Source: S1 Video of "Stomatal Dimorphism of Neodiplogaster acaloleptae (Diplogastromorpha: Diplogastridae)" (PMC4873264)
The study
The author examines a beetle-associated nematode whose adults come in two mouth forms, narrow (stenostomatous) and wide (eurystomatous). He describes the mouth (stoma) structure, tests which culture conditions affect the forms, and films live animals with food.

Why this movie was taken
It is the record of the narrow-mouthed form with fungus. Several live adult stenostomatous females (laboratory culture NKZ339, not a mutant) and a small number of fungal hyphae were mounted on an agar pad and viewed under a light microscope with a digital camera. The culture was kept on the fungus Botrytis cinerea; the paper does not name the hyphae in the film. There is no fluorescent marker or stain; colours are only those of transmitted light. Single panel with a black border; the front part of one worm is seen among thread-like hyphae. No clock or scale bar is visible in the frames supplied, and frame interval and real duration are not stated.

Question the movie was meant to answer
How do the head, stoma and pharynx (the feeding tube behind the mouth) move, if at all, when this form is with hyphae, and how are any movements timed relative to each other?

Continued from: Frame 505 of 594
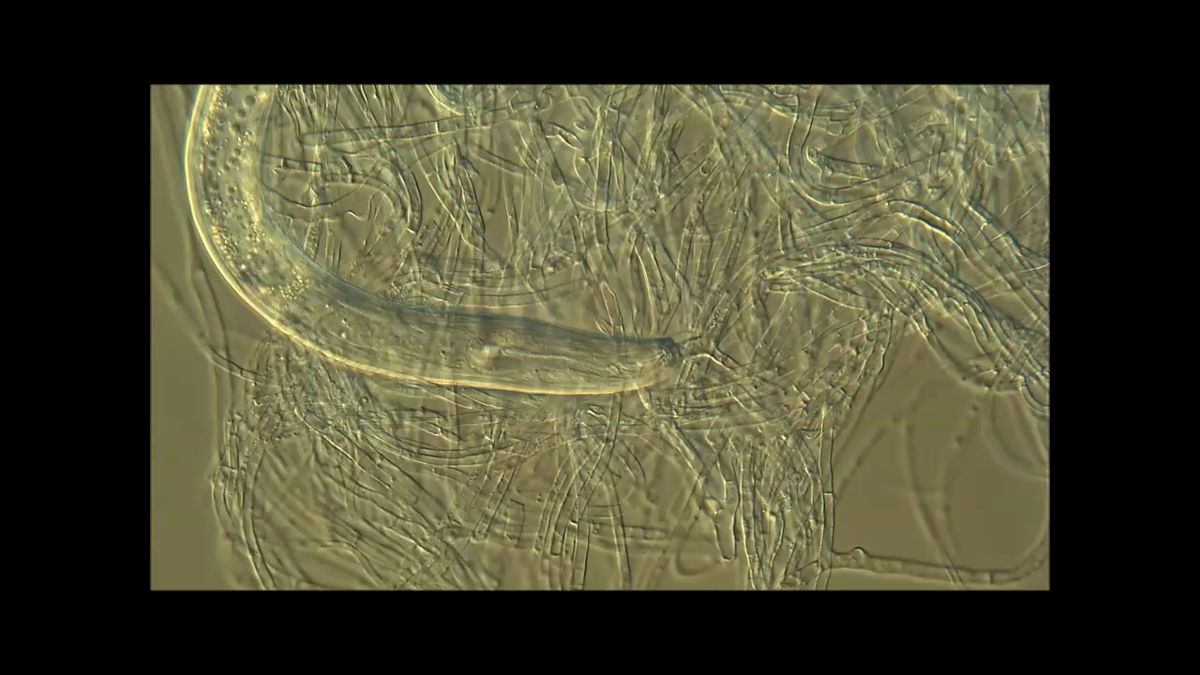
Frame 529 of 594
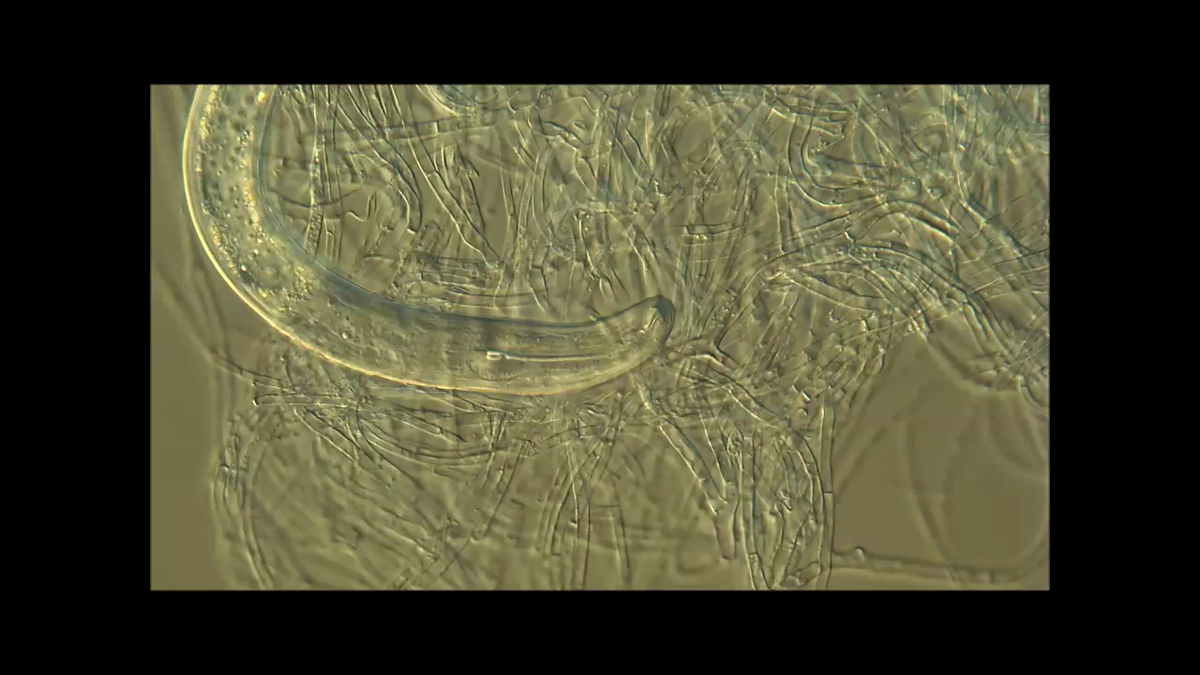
The worm finishes the inward swing, curling her head tip toward the inside of the trunk curve and then resting her lips at a new place among the hyphae. The bend is fastest at the start, slows, and is nearly still for the second half. It lies in front of the median bulb, so body-wall muscle on the now concave side near the lips probably shortens and then holds its tension. The bulb stays almost in place, so the slight backward creep has not continued and this is local searching.

Once the head has settled, the bulb lining sharpens from a diffuse spot into a small two-rimmed box, and the lumen ahead becomes a crisp line without the first kink. Focus deepens at the same time, and this compact shape matches the closed lining seen between earlier pumps.

Near frame 527 the stoma rods edge toward the lips and then slip back, and the bulb rims part slightly for a frame or two. The head outline does not move, so this is probably a small stroke of the stoma and pharynx, far weaker than the pumps of the earlier bouts. She may be testing the new site, which is a guess. Fine ridges converge on the lips, but no separate tooth stroke or hyphal puncture is resolved.

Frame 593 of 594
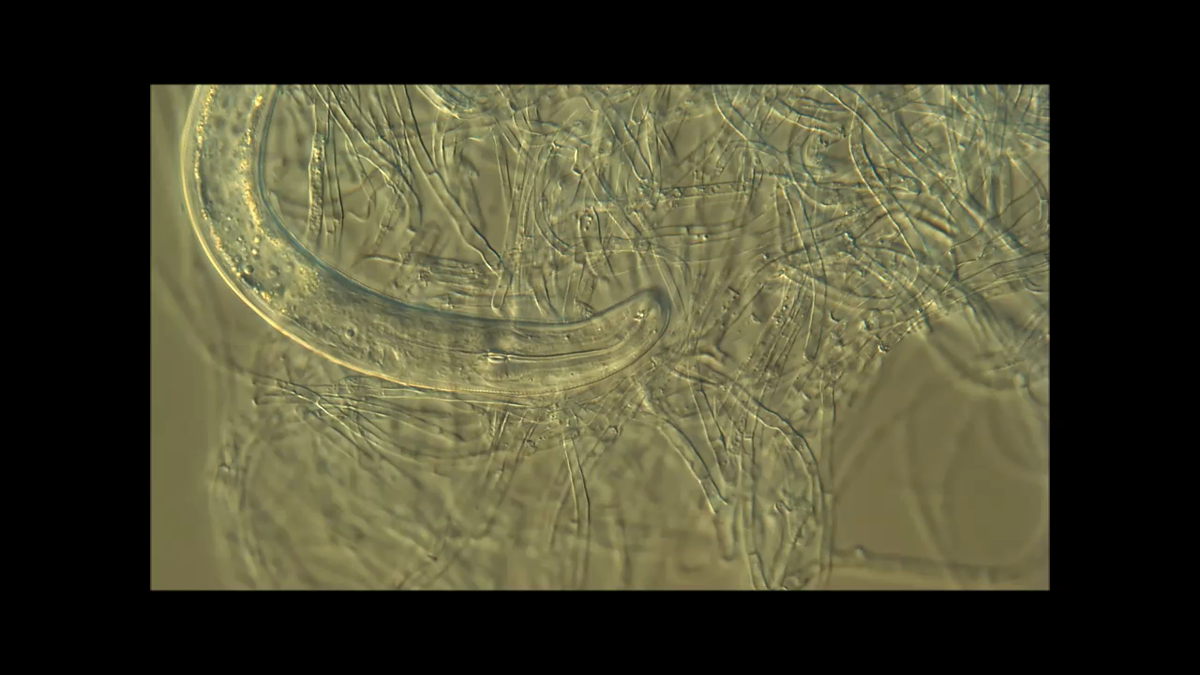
The worm makes two more small strokes of the stoma and then pumps in a strong bout while her head stays in one place. Near frame 535 the stoma rods slide toward the lips and back, with hardly any bulb opening. They advance again from about frame 540, and at frame 543 the bulb suddenly opens into a rounded chamber. It opens eight times up to frame 582, first with short and partly incomplete closings, then closing fully and opening about every six frames. From frame 583 to the end it stays narrow. Hyphae nearby keep their sharpness during the later cycles, so focus does not explain them.

The lumen ahead widens and narrows in the same frames as the bulb, so bulb and anterior pharynx open together. The stoma pieces also shift slightly toward the lips at each opening and back at closing, while the head outline does not follow this rhythm. Radial muscles along the anterior pharynx and bulb are probably contracting together, opening the lumen and pushing or pulling the stoma as one unit, with elastic cuticle reversing the stroke.

Her head only edges slightly deeper into its curl, so pumping does not need head swings. No separate tooth stroke, punctured hypha or passing food is resolved, so ingestion is probable but not shown.

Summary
The worm feeds through a narrow stoma joined to a muscular pharynx. Body-wall muscle aims her mouth, while pharyngeal radial muscle probably opens the lumen against elastic cuticle. Times are frame numbers, as the real interval is unknown.

She alternates between moving her head and pumping with it held still. Clear pumping comes in four bouts: five pumps at 20–40, five at 60–82, seven at 207–238 and eight at 543–582, mostly four to six frames apart. At the start of the first two bouts the stoma slides forward toward the lips, and in the first this straightens the kinked lumen. Between bouts she searches, swinging her lips between hyphal sites (41–57, 86–206, 240–447), and the front end creeps forward early on. The tip sometimes bends separately from the neck, most clearly in the S-shape at 367. She reverses from about 443 to 470, then swings her head toward the inside of the trunk curve, opposite to her earlier bend. Small stoma strokes near 527 and 535 precede the last bout, and she is quiet from 583. No hypha is visibly pierced or emptied.

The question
Head, stoma and pharynx all move, and the movie answers much of the timing. Within a bout the median bulb and the lumen ahead open in the same frame, and where the stoma is in focus it shifts slightly toward the lips at the same time, within about a frame, and eases back or pauses as they close. The head outline does not follow this rhythm. On a slower scale the order is: the head settles, the stoma advances, the bulb pumps, pumping stops, and the head moves again. Long holds also occur without pumping, as at 93–112 and 395–440, where the bulb stayed visible. The bulb is too blurred at 305–394 to exclude isolated pumps. In the third bout a pit at the lips suggests an open mouth. Stroke of the tooth alone, piercing, ingestion and pump rate per second remain unanswered.

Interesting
1. The lumen kink at frame 1 vanishes as the stoma advances about a third of the length of its rods, just as pumping starts. Protraction probably takes up slack in the pharynx and presses the stoma on the hypha. I am fairly sure of the movement, less of the cause. High-speed imaging at fixed focus, with and without pharyngeal muscle paralysis, would test whether those muscles move the stoma.

2. Small stoma strokes near 527 and 535, with little bulb opening, come before the strong bout at 543. They may be attempts to pierce or to test the site, with full suction added once the site is accepted. Confidence is low to moderate, from a single bout. Filming many site visits with dye-filled hyphae would show whether wall breach separates small strokes from full pumps.

3. The tip flexes past straight while the neck holds (367), suggesting separate control of front head muscles. I am fairly sure of the shape, but hyphae could guide it. Comparing worms on bare agar with worms among hyphae, then imaging calcium in head muscle if transgenic lines can be made, would separate muscle control from contact.

